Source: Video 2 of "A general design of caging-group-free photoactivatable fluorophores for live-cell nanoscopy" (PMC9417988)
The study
The authors make dyes (PaX) that are designed to turn from a non-fluorescent into a fluorescent form when lit with activation light, without a caging group, and test them as labels in fixed and living cells with confocal, STED and single-molecule microscopy.

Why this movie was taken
It is a live-cell time-lapse test of one label in STED, a super-resolution method. Living human U2OS cells stably express vimentin fused to HaloTag; the tag is labelled with compound 21 (PaX560-Halo, 100 nM), so the signal reports activated dye on vimentin filaments. According to the text, the imaging follows photoactivation of the dye. There is one panel and one channel, shown in a black-red-yellow-white colour scale that appears to code intensity (no key is given). Each frame corresponds to about 14 s; the file has about 41 distinct frames, and no clock is printed. Scale bar 2 µm.

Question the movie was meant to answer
What can be seen of the labelled filaments in a living cell under repeated STED imaging, and do their position, shape or signal change over time?

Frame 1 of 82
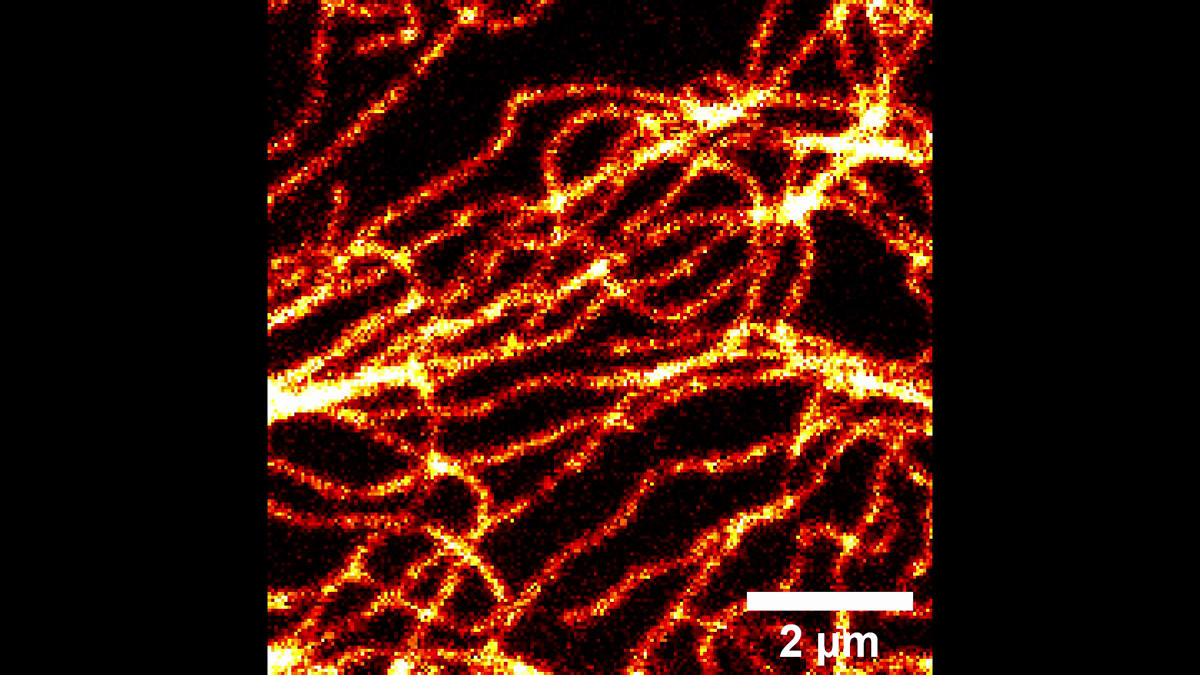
Vimentin forms the intermediate-filament network of this U2OS cell: rod-like proteins pair into coiled coils, join as tetramers, and anneal into flexible, non-polar filaments about 10 nm thick. In other cells this network resists large deformation and helps position organelles. Microtubule motors and actin flow move its filaments, which also anneal, sever and slowly exchange subunits. Here, each HaloTag on vimentin can bind PaX560, and only activated dye should fluoresce, so signal reflects local vimentin density combined with labelling and activation efficiency. Repeated STED scans every 14 s or so will test whether filaments shift, bend or regroup, and how long the dye's signal lasts.

At the start, the cell holds an extended, interconnected network across this roughly 8 µm patch of cytoplasm. Many strands run side by side along one shared axis, probably the direction in which the network is stretched or guided by microtubules. Others curve, loop or cross it. Strands converge into intense cables and nodes, where several filaments probably bundle or overlap; the thinnest strands could be single filaments or small bundles, since STED still blurs a 10 nm filament. The dark gaps lack labelled vimentin but may hold organelles or other cytoskeleton. One frame cannot separate bends under load from relaxed curves.

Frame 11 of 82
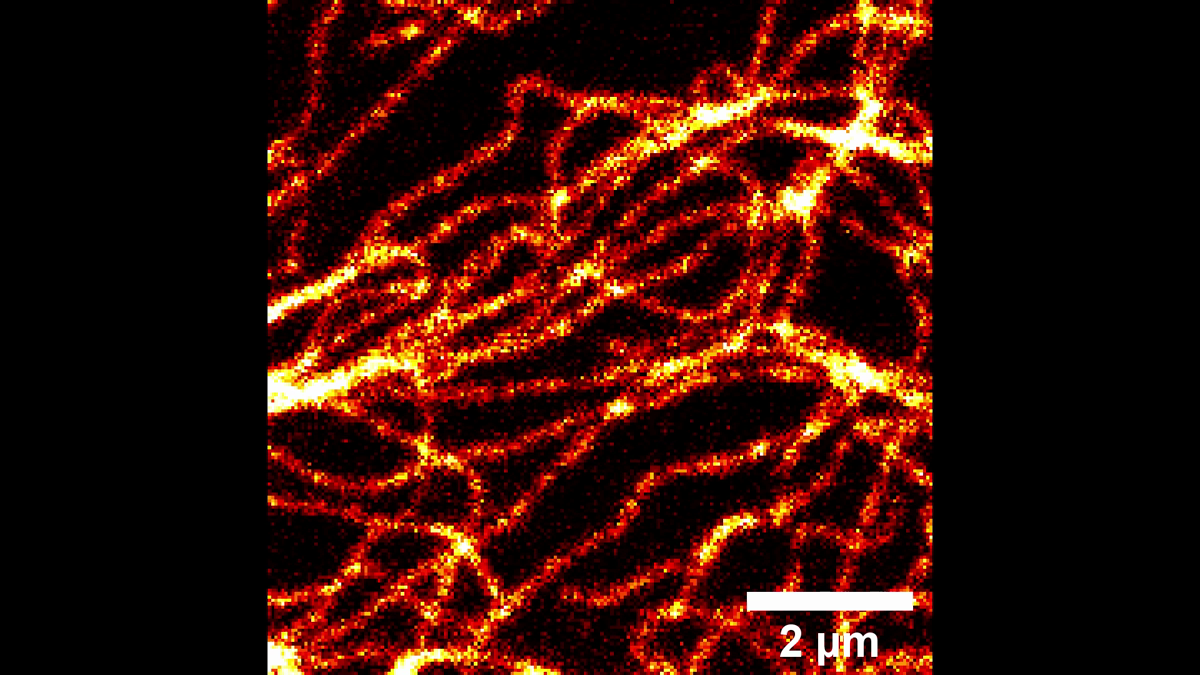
The vimentin network keeps its overall layout while individual strands are pushed, pulled and bent within it. Over about five scans, the thick cables and main junctions stay recognisable, so they probably act as bundled, well-connected anchors. Between them, the strand below the left-hand cable loses its sag and becomes nearly straight, mostly by the latest scan, as if slack were taken up. In the lower right, a gently sloping strand bows into a tight arch, and a shoulder on the upper long strand sharpens into a hook. Opposite shape changes in neighbouring strands argue against simple drift of the whole cell and suggest local forces.

Kinesin or dynein pulling along microtubules, actin flow, or passing organelles could each provide these forces; none is labelled here. Bending can also reflect slack or compression. The arch's stronger signal probably reflects filament overlap or a shift into focus rather than new assembly. Elsewhere the signal has already fallen by about 15% in thin and thick strands alike, as early bleaching of activated dye would produce, yet the strands remain clearly labelled.

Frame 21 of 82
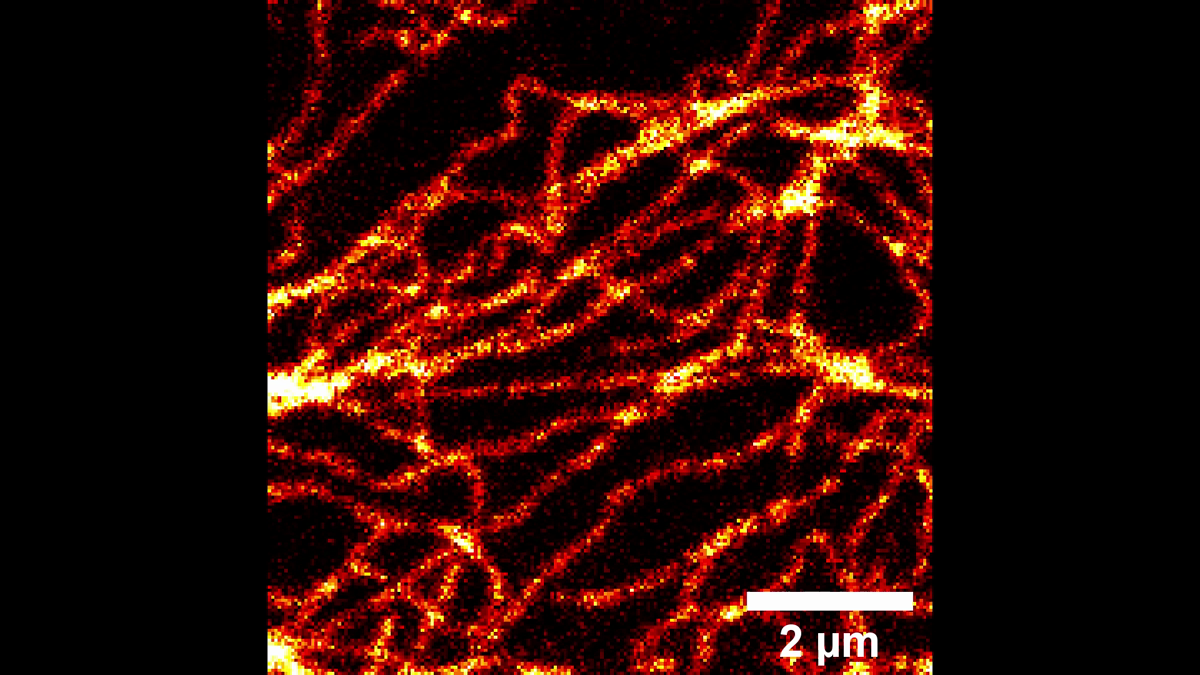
The vimentin network relieves one of its local bends while keeping its main anchor points. The tight lower-right arch does not relax at once: it persists for about three scans, its lower end turning steep, then unbends in the last two and lies nearly straight. This shows that the earlier bend was reversible, so it was probably an elastic response to a local push or slack that has since been released or pulled taut. The arch also loses its extra signal as it straightens, which fits the earlier idea of overlap or focus better than new assembly. Not all strands relax: the upper strand's hook closes further into a small overhang, while the connecting loop beside it is drawn out into a nearly straight, steep strand.

The cable junction above the arch becomes less continuous at its apex, probably because bundled filaments splay or leave focus; severing cannot be shown. On the far right, strands edge a more rounded dark gap, perhaps filled by an unlabelled organelle. About a quarter of the starting signal is now gone, in thin strands and cables alike, so dye bleaching is the likely cause; thin strands remain traceable.

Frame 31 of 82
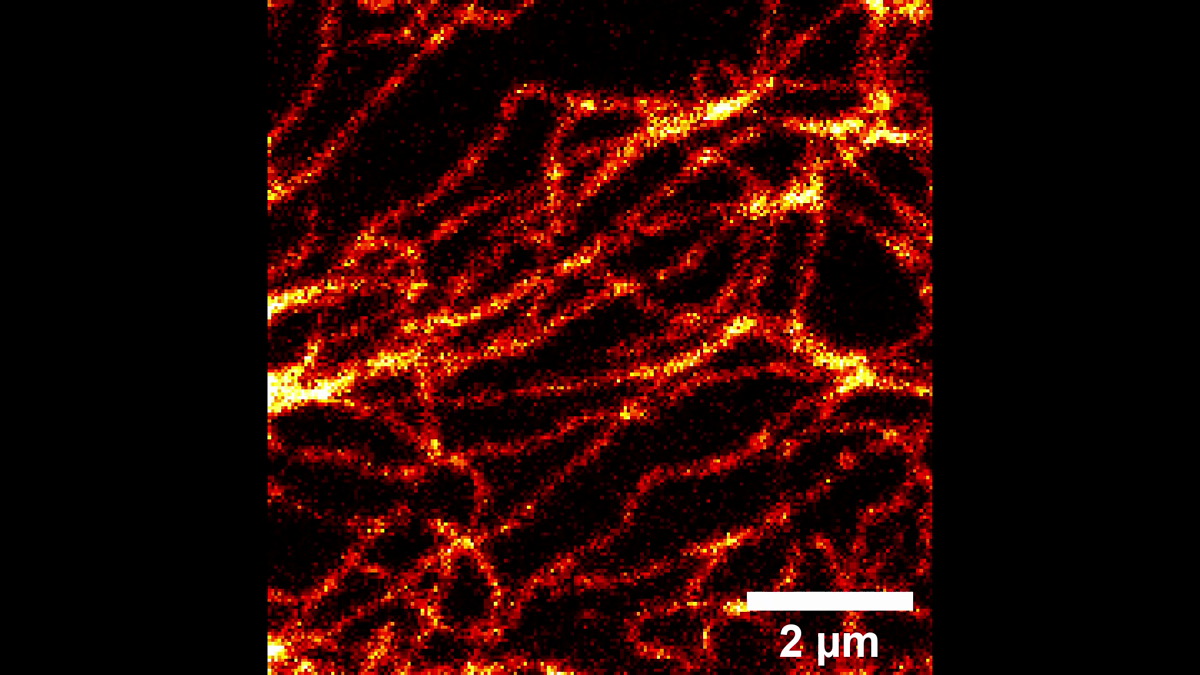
The vimentin network keeps loosening some local bends while forming others, again around stable cables. In the upper-left centre, a curled strand that closed a loop beneath the long upper strand loses its clear outline within the first one or two scans. Straighter strands and faint, diffuse signal then occupy the region, probably because filaments swing apart, straighten or leave the thin focal plane; disassembly cannot be excluded. The hook's overhang lasts about two scans longer, then opens into a rounded corner that stays in the same place, so the tightest part of the bend was reversible. Meanwhile, the long strand below the central cable gains a sharper S-shaped bend, indicating local forces or slack rather than network-wide relaxation.

Near the lower-left node, a straight strand appears in the middle scans, runs from the small loop toward the cell area below, and is gone by the last scan; a filament probably swung through the focal plane rather than assembling and dissolving within a minute. The cable apex becomes continuous again, which favours splaying or a focus change over lasting severing. Signal is down to about 60% of the start, consistent with steady dye bleaching, yet most strands remain traceable.

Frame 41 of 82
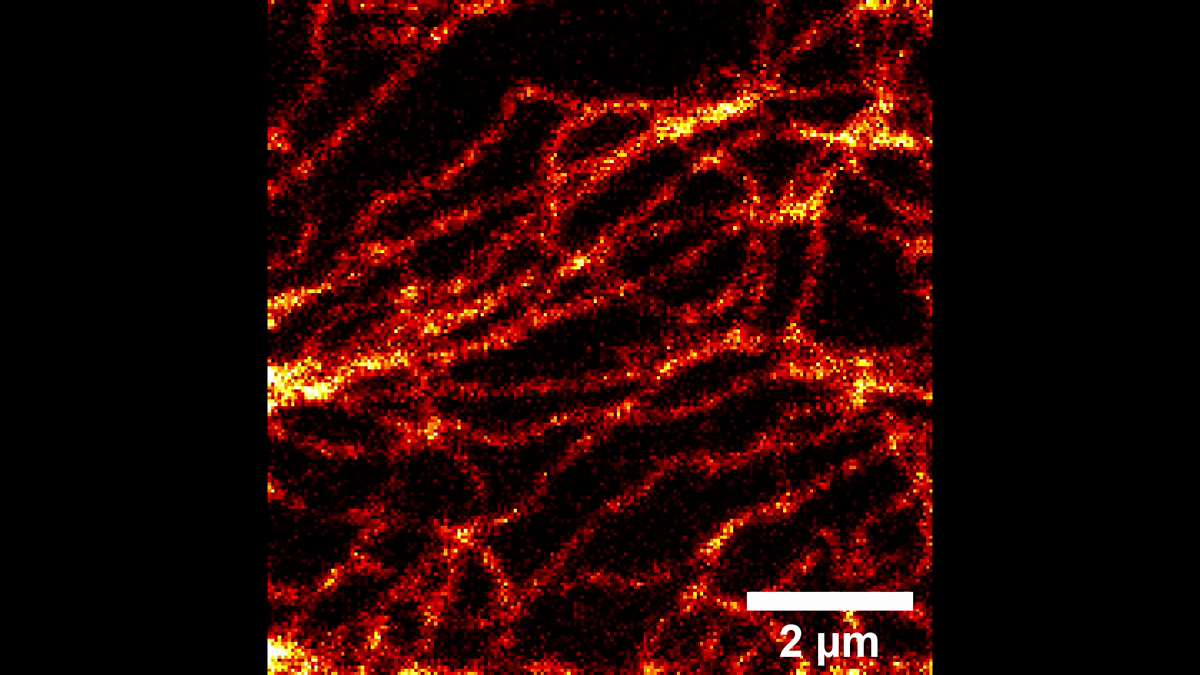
The network again pulls out local slack while its main cables stay anchored, so shape changes keep being reversible. The S-shaped strand below the central cable fluctuates over the first scans, then loses most of its sharp bend in the last two, becoming a nearly even slope. A small loop between the left-hand cables likewise gives way to straighter strands, and the junction beneath the lower of these cables is drawn about 0.2 µm toward it, so junctions between thin strands are less fixed than the cables. Probably a passing organelle or motor-driven push ended, or tension rose along these filaments; neither cause is labelled.

Not everything relaxes: the neighbouring lower-right strand becomes more continuous and holds its signal while the rest fades, with its lower end bending steeply, probably as filaments align into a bundle or enter focus. The right-hand cable looks broader and fainter near its apex, again fitting splaying or defocus. The upper strand keeps a distinct corner in the same place throughout; a crosslink or junction may hold it. About half the starting signal is now gone, from thin strands and cables in nearly equal proportion, as bleaching predicts, though most filaments are still traceable.

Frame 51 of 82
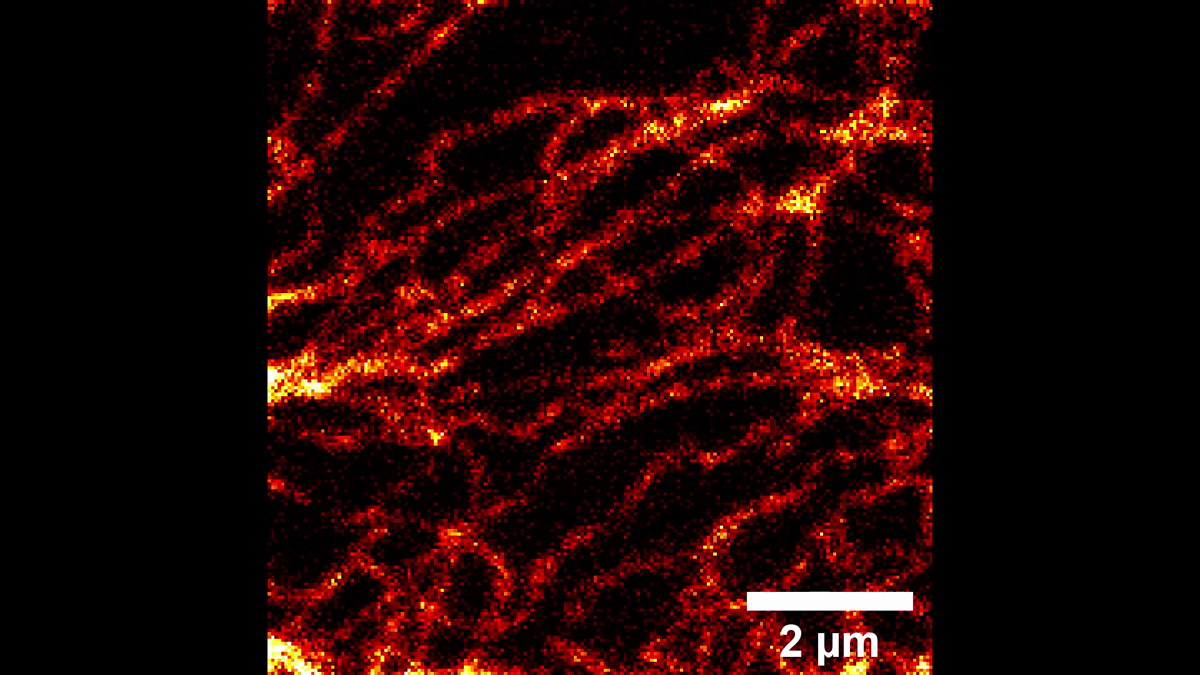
The network replaces one of its sharpest bends with another farther along the same strand rather than simply pulling it straight. The upper strand keeps its hook through the first scans, along with a shallower bend lower down. Then, within a single scan, at about 5.1 to 5.4 min, the hook straightens while the strand beside the lower bend bows out by roughly 0.6 µm into the vimentin-poor region. The sharp corner now lies about 1.2 µm nearer the left-hand cables, where it stays. This weakens my suggestion that a crosslink fixed in place held the hook. One scan every 14 s cannot show whether the old bend slid along or one relaxed as a second was pushed out; a motor-driven organelle, a sliding microtubule contact or slack passed between attachment points could do either, and none is labelled.

Below the central cable, the two strands rise into smoother, nearly parallel arches toward the right-hand junction. The next strand down first evens out, then regains a stepped bend, so local loading repeats. The lower-right strand's steep end only fluctuates. Thin strands look fainter and grainier, fitting gradual bleaching, with defocus possible, while the main cables keep their layout.

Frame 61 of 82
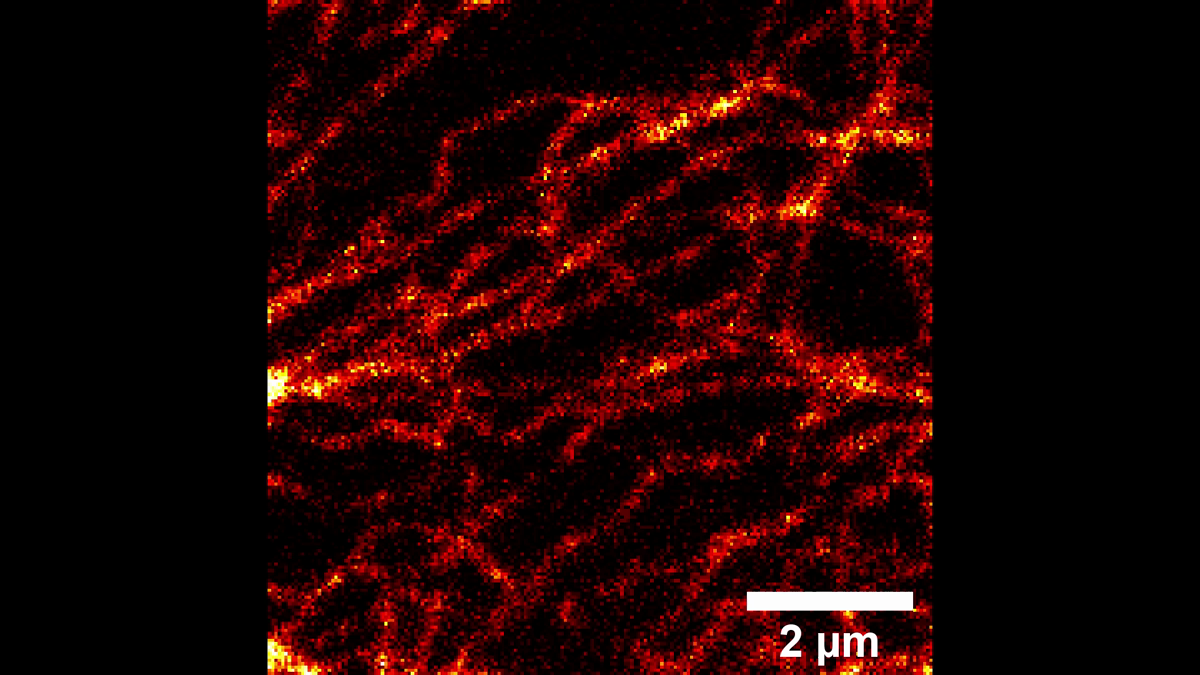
The network now holds its relocated bend while releasing another. The upper strand's corner softens into a slope early on, then sharpens again at nearly the same place and stays there, with a straight, steep segment below it. Return to one position suggests a temporary anchor, such as a crosslink, a crossing filament or an organelle, under varying tension. Together with its earlier jump, this fits an attachment that can shift and then hold again, though none is labelled.

The lower-right strand keeps its steep, curved end through most scans, then swings into a more even diagonal in the last one, probably as a local load ends or the end leaves focus. The paired arches below the central cable fluctuate, and the lower one becomes patchier; in one thin optical section, that cannot be called severing. Main cables and junctions stay put, and the stepped strand keeps its bend. Thin strands are fainter and grainier, consistent with continued bleaching, but much of the network remains traceable.

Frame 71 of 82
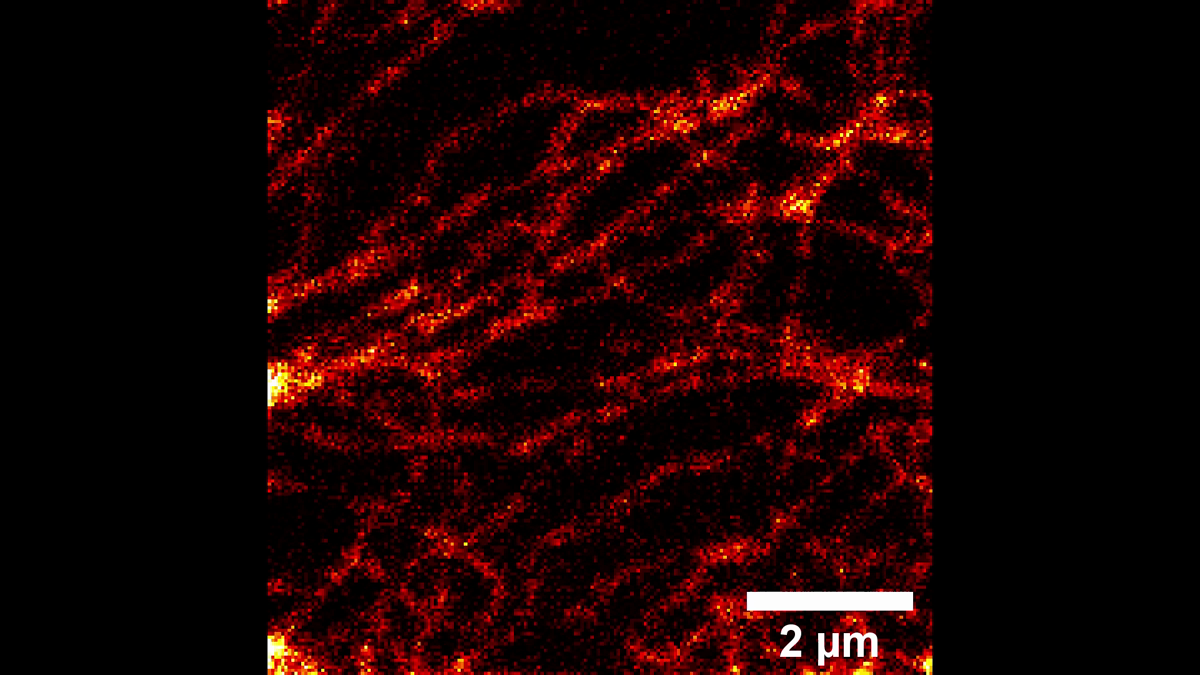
The network releases slack in its lower half and draws several crooked filaments into smoother lines, while the main cables and junctions hold. Beneath the left-hand cable, a bent strand and the hooked end of its neighbour line up within the first two scans into one long shallow path. It buckles again late and then smooths out. This could be sliding or unbending of overlapping filaments; end-to-end annealing is known for vimentin, but cannot be distinguished from alignment here. The stepped strand below also loses its kink and stays gently arched, so the load that bent it has probably ended.

The upper strand's corner switches back and forth: it rounds off in the first scan, re-forms, gains a slanting rather than steep lower leg over the middle scans, and rounds off again in the last. Changes this quick and reversible fit tension that fluctuates around a temporary hold better than steady relaxation. The connecting loop to its right similarly tilts from steep to diagonal. Signal is near a third of its starting level and thin strands are grainier, probably from accumulated bleaching, with focus contributing, yet the thick bundles remain clear.

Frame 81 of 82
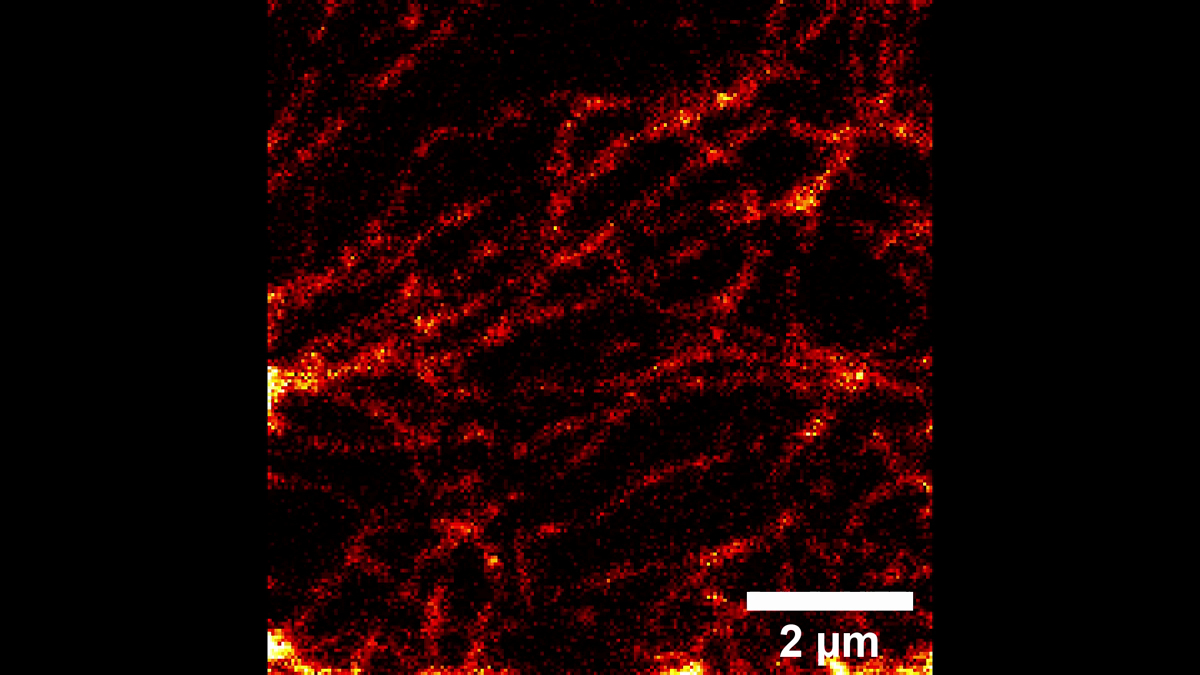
The network reopens slack in the lower strands while its main cables and junctions hold. Beneath the left-hand cable, the long shallow path starts almost smooth, builds into a pronounced rise-and-dip over the middle scans, and ends patchy at the bend. The straightening noted earlier was therefore temporary, which favours alignment of overlapping filaments over lasting end-to-end annealing; the late gap could be slipping, defocus or a break. A branch descending from the cable also becomes clearer, enclosing an oval vimentin-poor space. Right of centre, strands again curve around a rounded gap, as they did in the first scans, so this part of the mesh keeps returning to an open loop; an unlabelled organelle may sit in it.

The upper strand's corner re-forms clearly in the first two scans, the second time about 0.4 µm farther toward the left-hand cables. It then bulges into a smooth curve and slope, and returns as a faint corner in the last scan. The connecting loop near it swings back to steep early and mostly stays so. The lower-right strand bends, then straightens. Just over a quarter of the starting signal is left and thin strands are grainy, consistent with cumulative bleaching plus focus shifts, yet about 40 scans in, the principal filaments remain traceable.

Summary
Vimentin assembles into flexible filaments that bundle and interconnect; in other cells this network resists deformation and is moved by microtubule motors and actin flow. Here, thick cables and junctions kept their layout for about 9 minutes (41 scans), with the left-hand cable creeping only about 0.2 µm, while the strands between them bent, straightened and bent again.

By about 1 min, one strand lost its sag while another bowed into an arch; by 2.3 min the arch had straightened, though similar bends returned later. Loops opened and bends relaxed between 2.3 and 4.7 min. Within one scan, at 5.1 to 5.4 min, the upper strand lost its sharp corner and gained another about 1.2 µm away, which softened and re-formed repeatedly until the end. Lower strands straightened by about 8 min and buckled again by 9.3 min. Neighbours changed differently, so local forces or slack are more likely than whole-cell drift; their source is unlabelled. In other U2OS cells, vimentin's sideways motion over minutes combines confinement by crosslinks with active forces from microtubules and actin (PMC12127793), which fits this pattern. Signal fell steadily, probably mainly through bleaching.

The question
Partly answered. Individual strands, bundles, loops and junctions are resolved in the living cell, most clearly in frames 1–41. Position and shape clearly change: the lower-right arch (frames 11–21), the displaced corner (45–47) and the lower strands (61–81) show this, while the main cables keep the same layout.

Signal also changes. It falls by about 3% per scan, to roughly 72% of the start by frame 21, half by 41 and 28% by 81, when many thin strands are broken into grainy pieces. Thin and thick strands fade in nearly the same proportion, which favours bleaching over filaments leaving focus as the main cause; the values assume an unchanged, linear display scale, and clipping of the brightest cables hides part of their loss. One thin section cannot separate severing from filaments leaving the plane. No pre-activation frame tests photoactivation, and no control tests light damage.

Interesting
First, the upper strand's corner jumps and then repeatedly re-forms (frames 45–81). This could mean an attachment that slips and re-catches, perhaps at a microtubule or organelle, or one bend relaxing as another is pushed out. Confidence is high for the movement, low for the cause. Faster two-colour imaging with microtubules, plus motor inhibition or nocodazole, would test it.

Second, a rounded vimentin-poor space on the right persists throughout, with strands along its margins. It may hold an organelle caged by the network. Confidence is high that it persists, low about its contents. Co-labelling mitochondria, lysosomes and endoplasmic reticulum with 3D imaging would identify them.

Third, narrow strips of vimentin along the lower border and left edge, 0.2 to 0.4 µm wide, keep half or more of their signal while the interior keeps about a quarter. The upper and right borders fade like the interior, so a lower light dose at all edges cannot explain it. Unbleached filaments may move in from outside the scanned area, the dose may be lower on two sides only, or clipping may hide early loss in thick bundles. Confidence is high for the difference, low for the cause. Imaging a larger field afterwards, and varying dose and interval, would distinguish these and show whether illumination itself alters filament motion.

